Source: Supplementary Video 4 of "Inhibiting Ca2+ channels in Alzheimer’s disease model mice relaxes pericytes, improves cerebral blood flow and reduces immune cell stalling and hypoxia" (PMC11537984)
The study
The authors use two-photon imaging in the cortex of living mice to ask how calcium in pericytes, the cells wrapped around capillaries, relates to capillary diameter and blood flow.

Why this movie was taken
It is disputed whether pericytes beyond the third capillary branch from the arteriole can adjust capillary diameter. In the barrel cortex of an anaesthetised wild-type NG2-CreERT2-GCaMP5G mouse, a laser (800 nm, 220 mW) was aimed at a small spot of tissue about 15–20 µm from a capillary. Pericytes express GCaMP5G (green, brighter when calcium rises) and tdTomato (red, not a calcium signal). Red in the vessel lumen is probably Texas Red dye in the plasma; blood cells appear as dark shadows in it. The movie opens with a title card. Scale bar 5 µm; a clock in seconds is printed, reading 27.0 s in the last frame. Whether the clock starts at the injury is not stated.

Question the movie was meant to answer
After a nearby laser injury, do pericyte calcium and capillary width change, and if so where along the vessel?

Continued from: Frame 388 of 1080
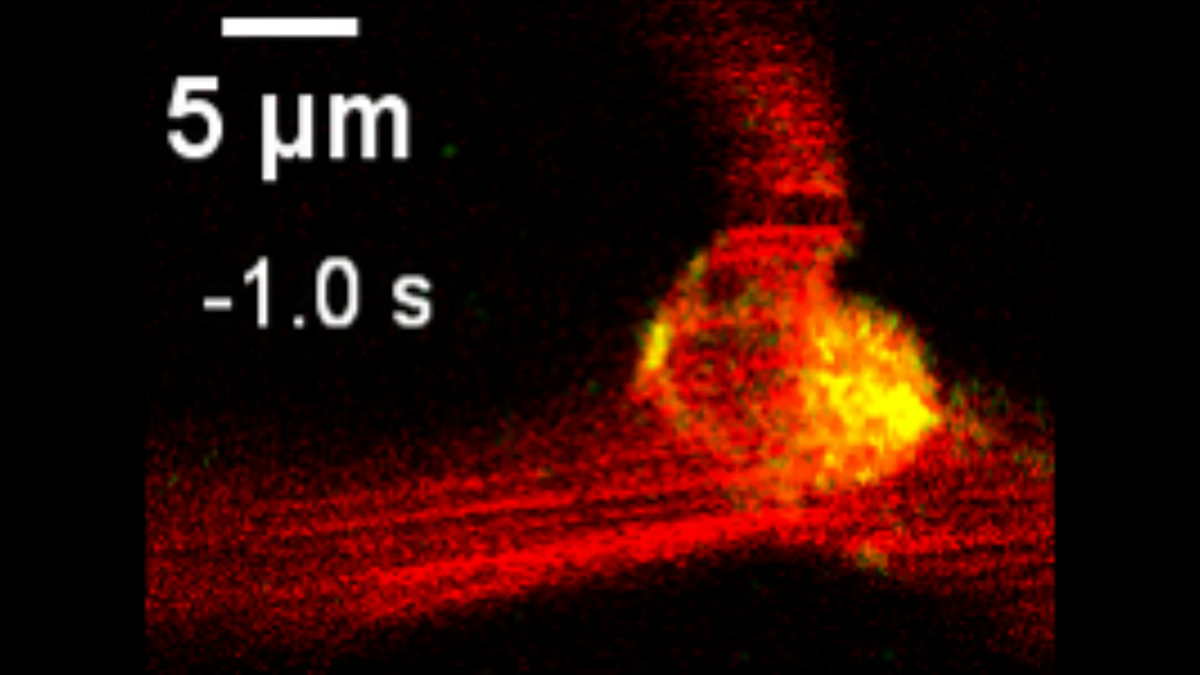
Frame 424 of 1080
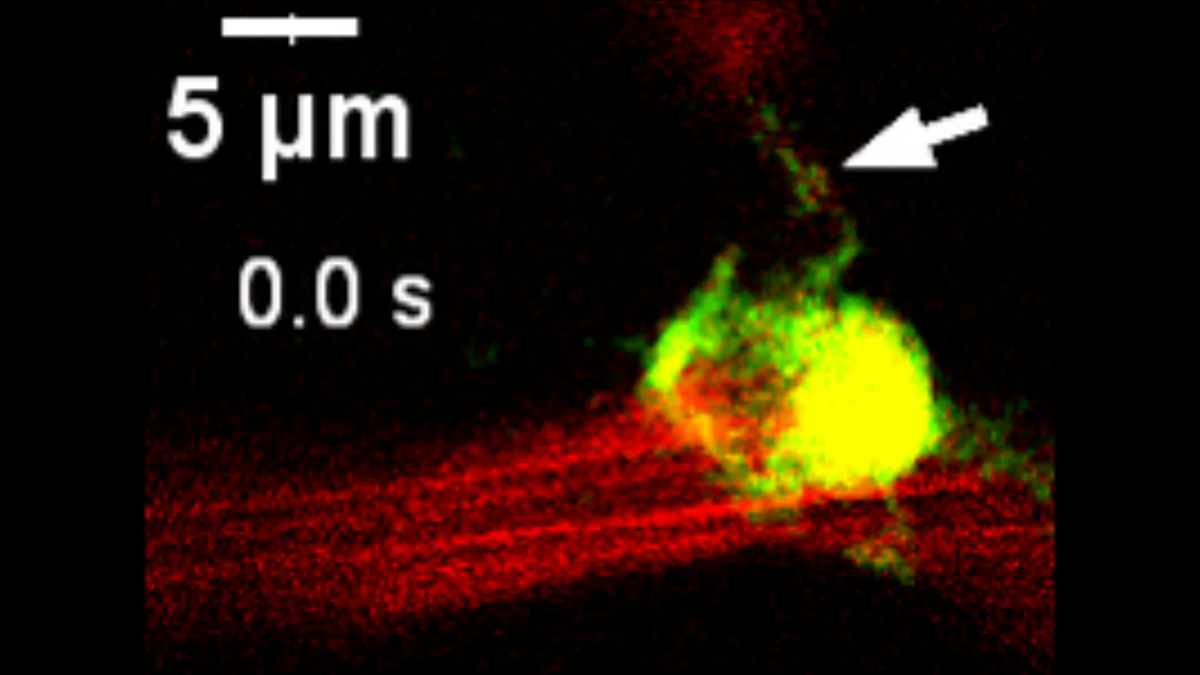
The pericyte now has a strong calcium rise throughout the cell, and the capillary branch it grips has lost its plasma column. In the first image after injury, GCaMP5G fills the soma and lights processes around the branch mouth, along the branch and across the wider vessel, several of them barely visible before. The soma's red signal also increased, so spillover or a focus shift may contribute there, but GCaMP5G dominates the processes, as a real calcium rise predicts.

Plasma dye has gone from the stretch just beyond the soma, at the arrow, but remains dimly farther along. A process there lies within the former lumen outline, so the tube has probably narrowed, though the process could lie over its face, and a lodged blood cell would also exclude dye. The wider vessel remains filled and streaked, arguing against general loss of flow.

One frame cannot establish a stall. Imaging stopped during injury, so the order of calcium rise and narrowing is hidden, and 0.0 s marks the first post-injury image.

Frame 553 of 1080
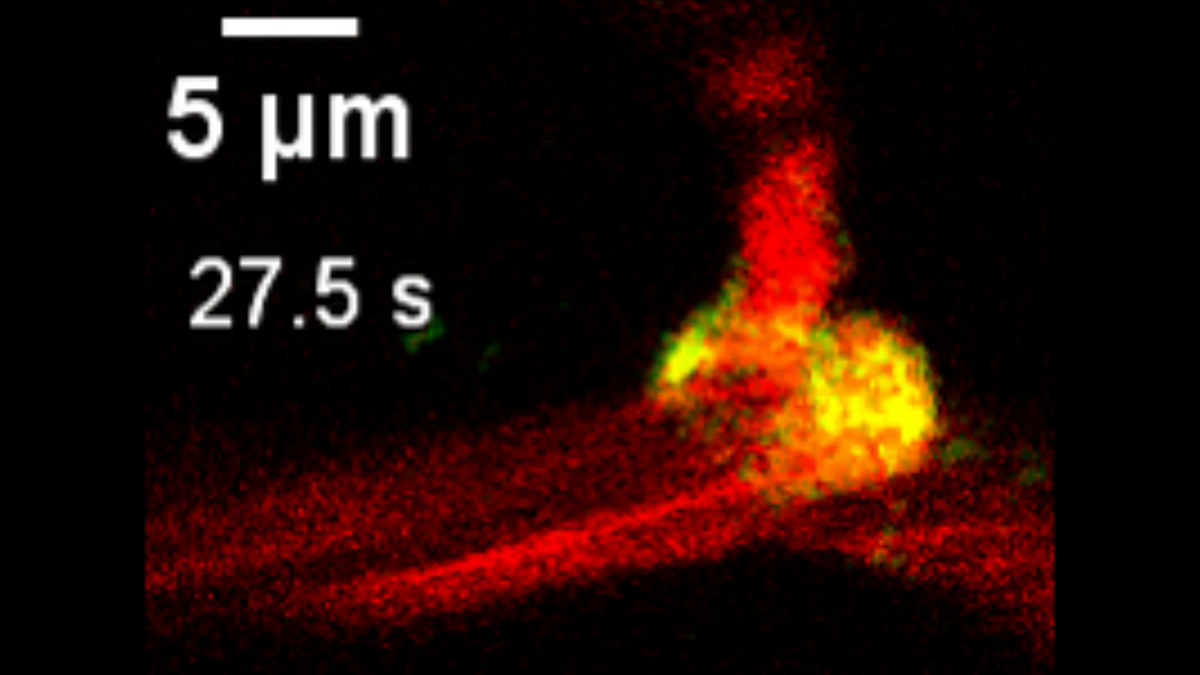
The capillary branch stays without plasma at the arrow from 0 to 2.0 s and carries it again by 2.5 s, so the obstruction was brief and reversible. The same gap in five successive images, after a baseline of constantly rearranging blood cells, supports a stall, although a lodged cell and a closed lumen both exclude dye. From 2.5 s on, the dark bands and plasma slugs differ in every image, so blood cells move again, while the wider vessel stays streaked and keeps its width throughout.

The pericyte's soma is still near its peak GCaMP5G when dye returns; calcium falls clearly in soma and branch mouth only by about 15 s. Reopening therefore did not wait for whole-cell calcium recovery. In the process at the arrow, GCaMP5G halves between 1.0 and 2.0 s while tdTomato hardly changes, just before dye returns, as local relaxation would predict; but it recovers partly with the lumen open, so upstream pressure freeing a trapped cell remains as likely. The refilled lumen, about 3.5–4 µm wide, is still a quarter slimmer than at rest, and fills beneath the process, which lies across its face and hardly moves.

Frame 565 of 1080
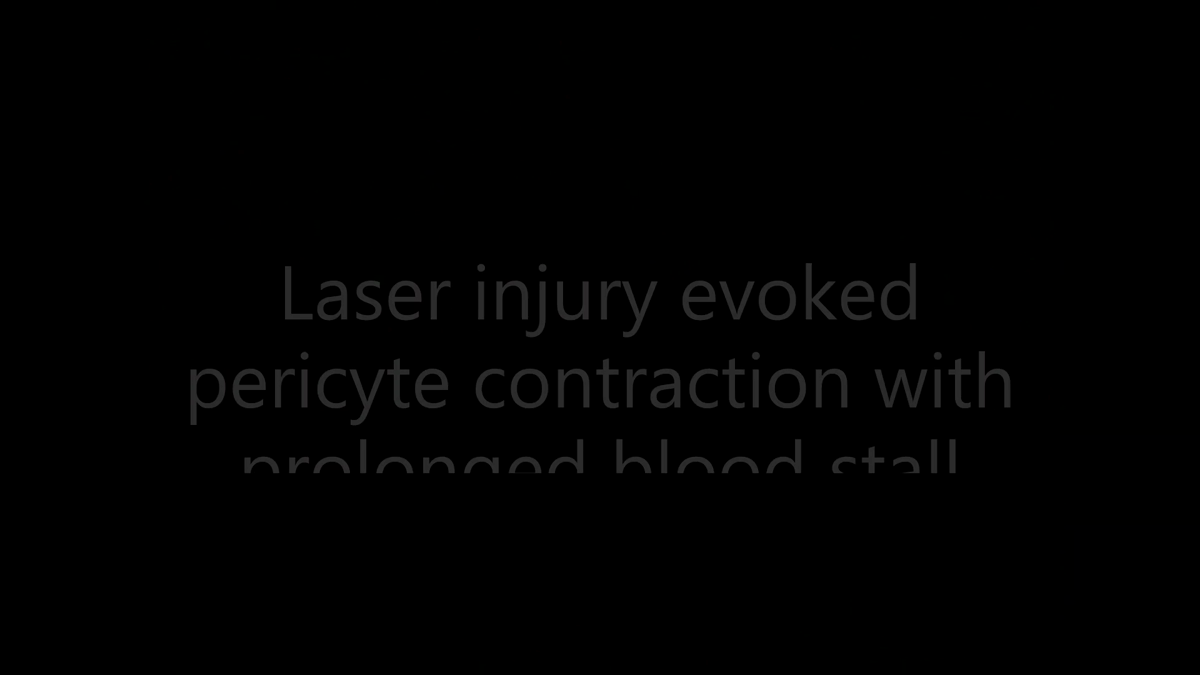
The capillary branch is carrying blood again as its record ends, and the pericyte has let GCaMP5G fall further along the process at the branch mouth, while its soma is still raised or near its already clear resting level. At 27.5 s plasma fills the stretch beyond the soma; a second later, narrow dark bands cross it all the way along. They are closer together than red cells at rest in single file would normally sit, so they are probably cells sweeping past while the scan builds the image. A tightly stacked file could look similar, but blood must have moved in that second. This strengthens the case that the stall reversed, though full recovery of diameter was not shown.

The next title announces contraction with what reads as "prolonged blood stall" (its last line is cut off), with no tissue yet. If pericyte tone sets stall duration, raised calcium and a narrowed lumen should last as long as the halt; a lodged cell could hold it after calcium falls.

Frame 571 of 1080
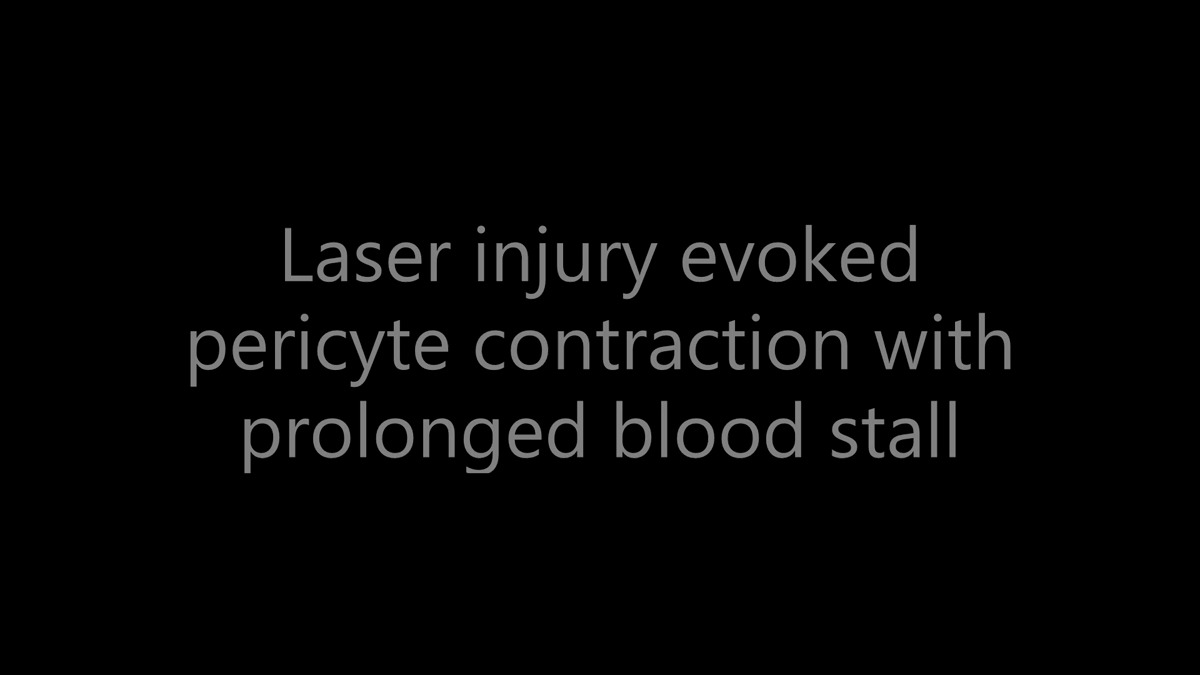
The pericyte and capillary of the third recording are not yet in view. The title now reads in full "Laser injury evoked pericyte contraction with prolonged blood stall", which confirms the wording reported earlier but shows nothing about calcium, lumen width or flow, and no biological time has passed.

"Prolonged" can be measured against the previous branch, where plasma was absent to 2.0 s and back at 2.5 s. A longer halt also makes another cause more plausible. In other work, laser damage to the endothelium makes platelets stick and form a plug, which could hold blood cells back without any pericyte force. Plasma dye leaking into the tissue, or a dark mass filling a lumen of resting width, would point to wall injury and a plug. An intact wall with a lasting neck beneath calcium-rich processes would favour the pericyte, although a squeeze and a trapped cell could act together.

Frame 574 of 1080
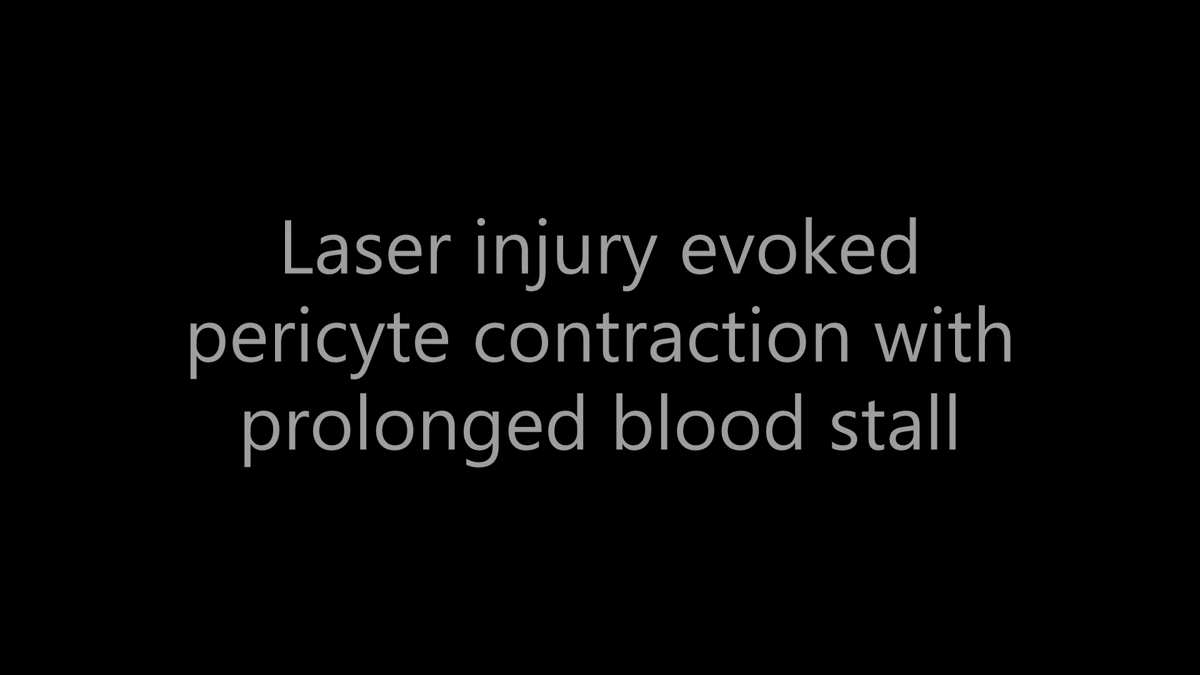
The pericyte and capillary of the third recording remain out of view. Only the same title has grown brighter, so calcium, lumen width and flow are still unknown and no biological time has passed.

One earlier test was too strict: I said raised calcium should last as long as the halt if the pericyte causes it. In smooth muscle, force can outlast the calcium peak because myosin stays phosphorylated until its phosphatase acts, and attached cross-bridges detach slowly. Whether mid-capillary pericytes do the same is uncertain, but the first capillary here stayed slim as calcium fell. A lasting neck beneath the processes is therefore the better sign of pericyte grip, with calcium needed mainly at the start. If blood cells are still halted when the record ends, the movie will give only a minimum stall duration, not show that the stall is permanent.

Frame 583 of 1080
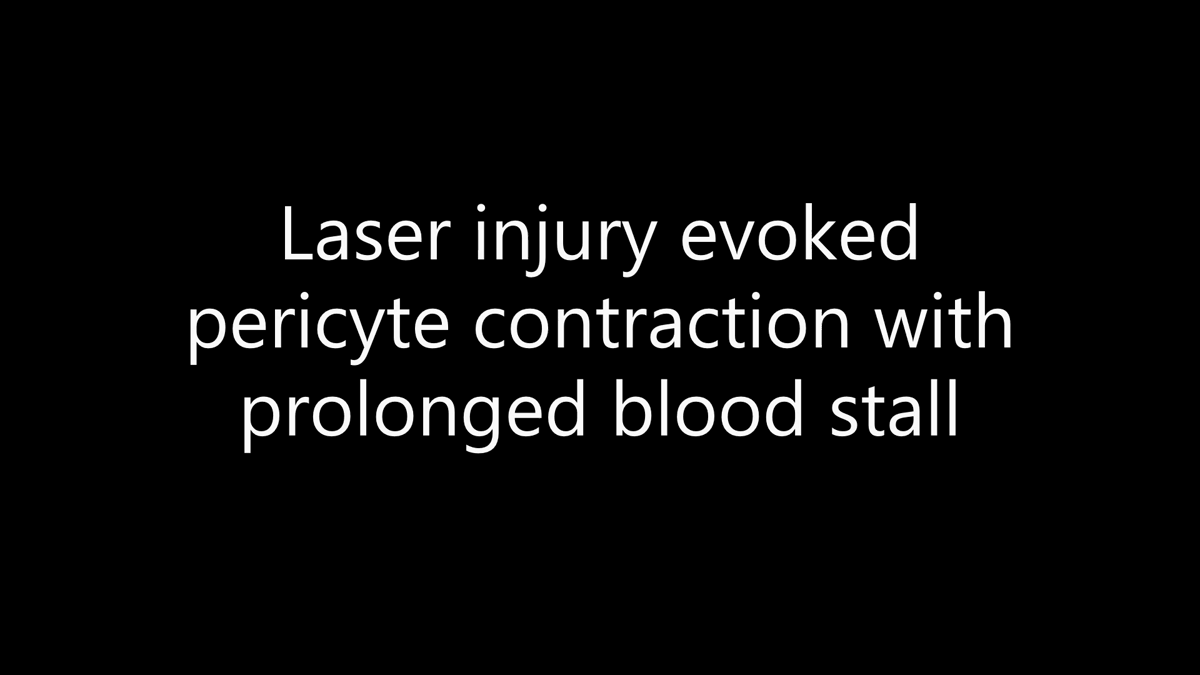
The pericyte and capillary of the third recording are still out of view: the same title has only reached full brightness, so calcium, lumen width and flow remain unknown and no biological time has passed.

One further alternative matters for a long stall. Blood pressure helps hold a capillary open, so when a vessel is blocked, pressure beyond the block should fall and the wall there may recoil inward slightly, while pressure before it rises. Some narrowing could therefore be a consequence of the halt, not its cause. Passive recoil should be mild and spread along the downstream stretch, whereas pericyte grip should give a focal neck beneath the soma or calcium-rich processes. The first capillary here looked slimmer beside the soma while blood cells kept moving, so that narrowing at least did not need a stall.

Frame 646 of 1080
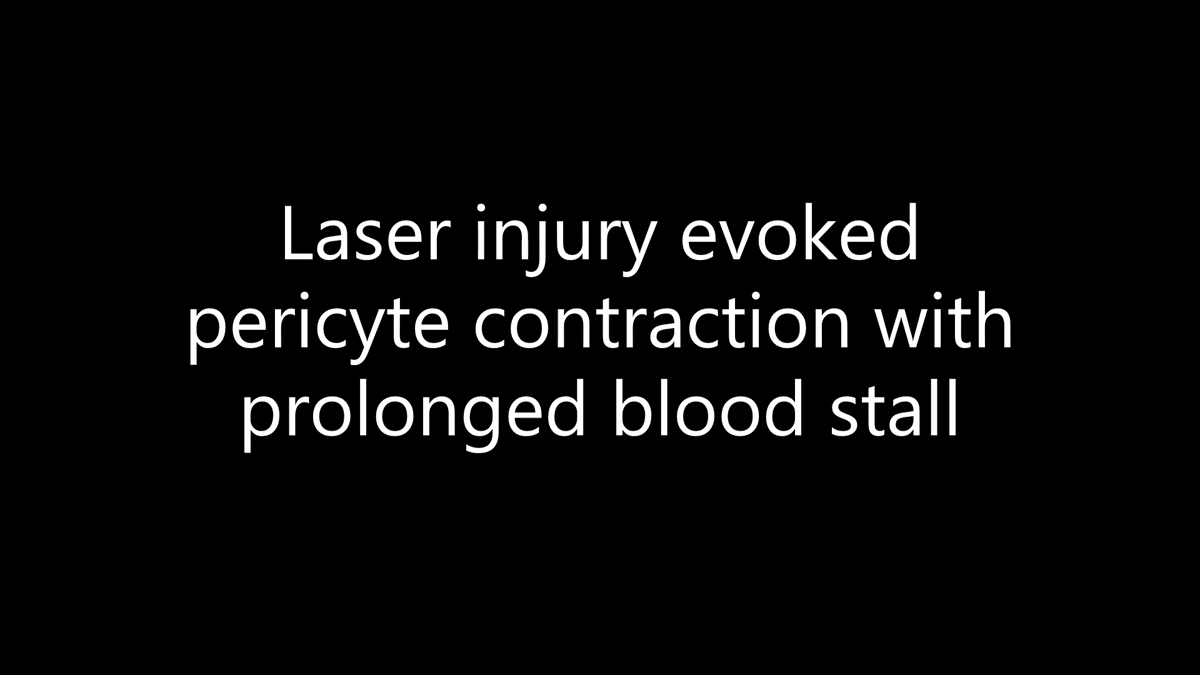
The pericyte and capillary of the third recording have still not appeared: the title is unchanged throughout, so calcium, lumen width and blood flow remain unknown and no biological time has passed.

The two recordings so far do set an expectation. Both pericytes showed raised GCaMP5G in the first images after injury, yet one capillary kept carrying blood cells while the other lost its plasma column for about two seconds. Similar calcium responses therefore need not produce the same block, probably because the outcome also depends on resting lumen width, the driving pressure and whether a blood cell happens to lodge. If the third capillary stalls for longer, a larger or longer calcium rise should not be assumed to be the reason; its starting width and flow before zero need comparing first.

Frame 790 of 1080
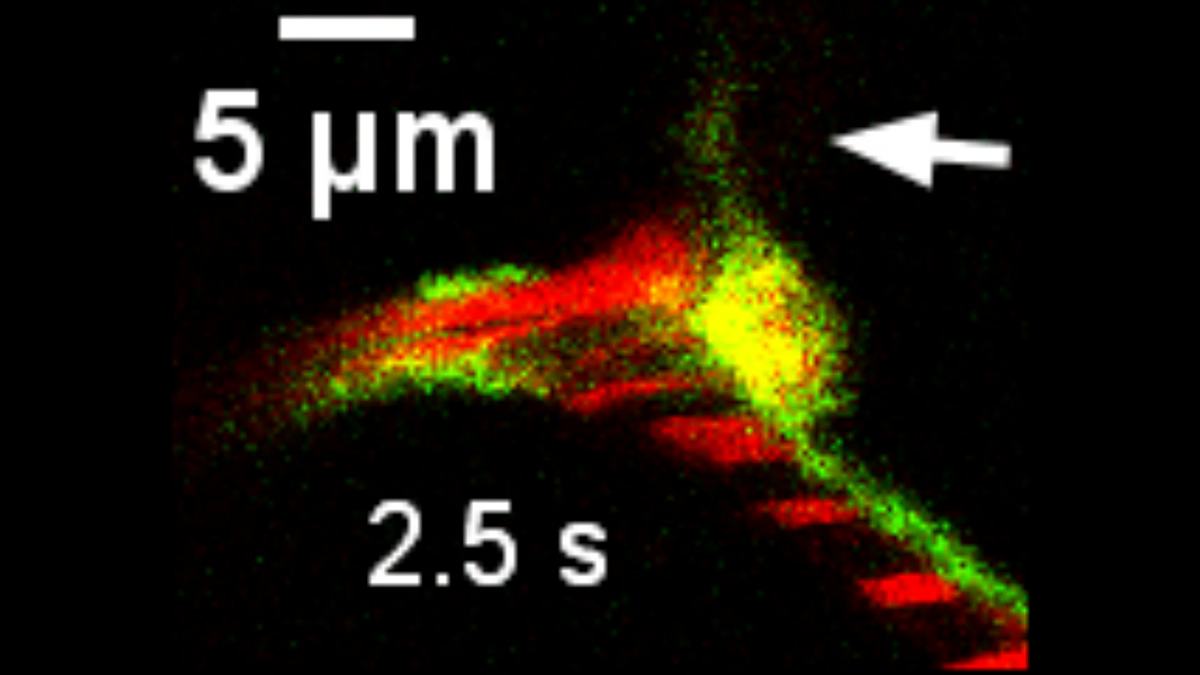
The third pericyte answers the injury with a strong calcium rise, and one of the three capillary branches meeting at its soma then loses its plasma column while the other two keep carrying blood. Before zero, all three lumens contained moving dye bands, the affected branch was about 5 µm wide, and GCaMP5G was weak outside the soma. At 0.5 s, the first image after injury, calcium is already at its peak in the soma and processes, yet the affected branch still holds banded plasma in a lumen a fifth or more slimmer. By 1.5 s that plasma is gone. Here calcium rise and early narrowing came before the block, as contraction requires.

At the arrow, a calcium-rich process lies inside the former lumen outline and only a faint trace of dye remains beside it. This could be further squeeze, a lodged blood cell or both. The two flowing branches also slim, by about a fifth, under their own calcium-rich processes, and the bands in the lower one become longer, probably because blood moves more slowly. Pericyte grip may thus act on all three, with only one closing.

No dye leaks visibly into the tissue. At 2.5 s the halt is not yet longer than the previous one.

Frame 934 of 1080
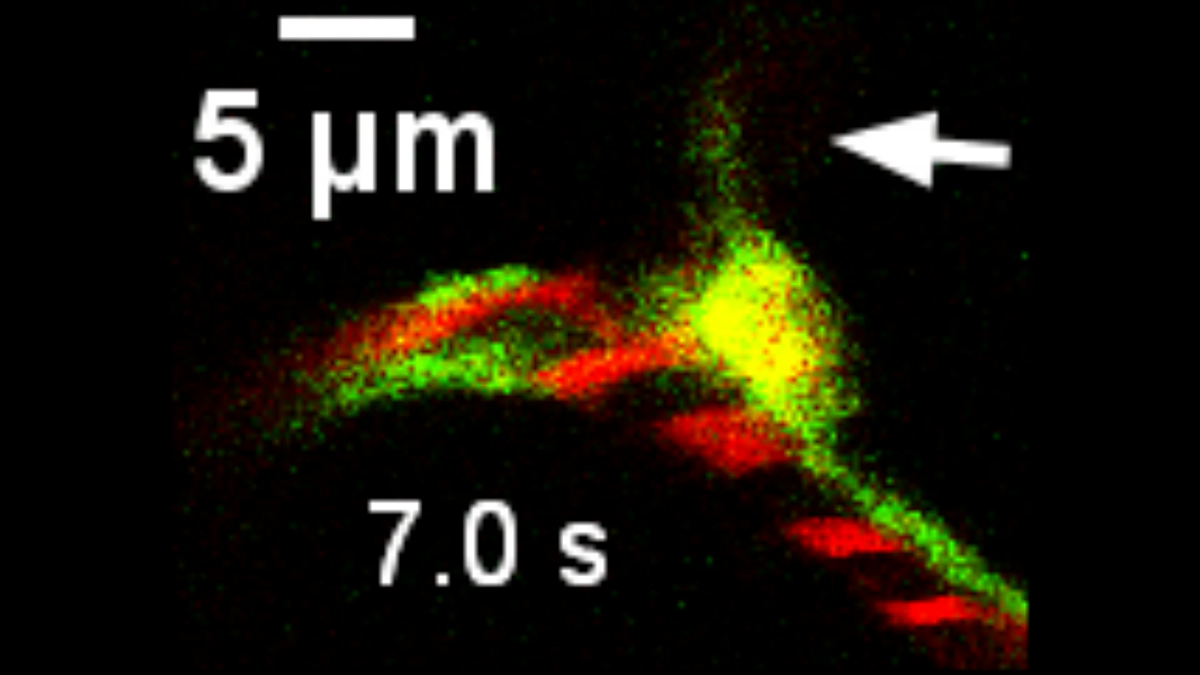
The pericyte keeps its calcium high, and the branch at the arrow stays without a plasma column in every image to 7.0 s. This halt has now outlasted the previous one, in which dye was back by 2.5 s. GCaMP5G stays strong in the soma and in the processes along the other branches, with only flicker; in the fainter process at the arrow it has slipped from its first peak but remains several times its resting level. The process holds its position, with a trace of dye still beside it. Between 4 and 5.5 s plasma also withdraws from the mouth of this branch, beside the soma, so dark blood cells probably now sit there. Sustained calcium could maintain the grip, but a trapped blood cell would look the same.

The two open branches keep flowing: the ladder of plasma and dark blood cells along the lower one changes spacing, and at 6.5 s a long plasma slug fills the junction with a long dark stretch beyond it, before the ladder returns at 7.0 s. Upstream supply has therefore not failed. If blood enters through one open branch and leaves by the other, this bypass probably limits pressure build-up at the blocked mouth, leaving less force to reopen it or dislodge a cell.

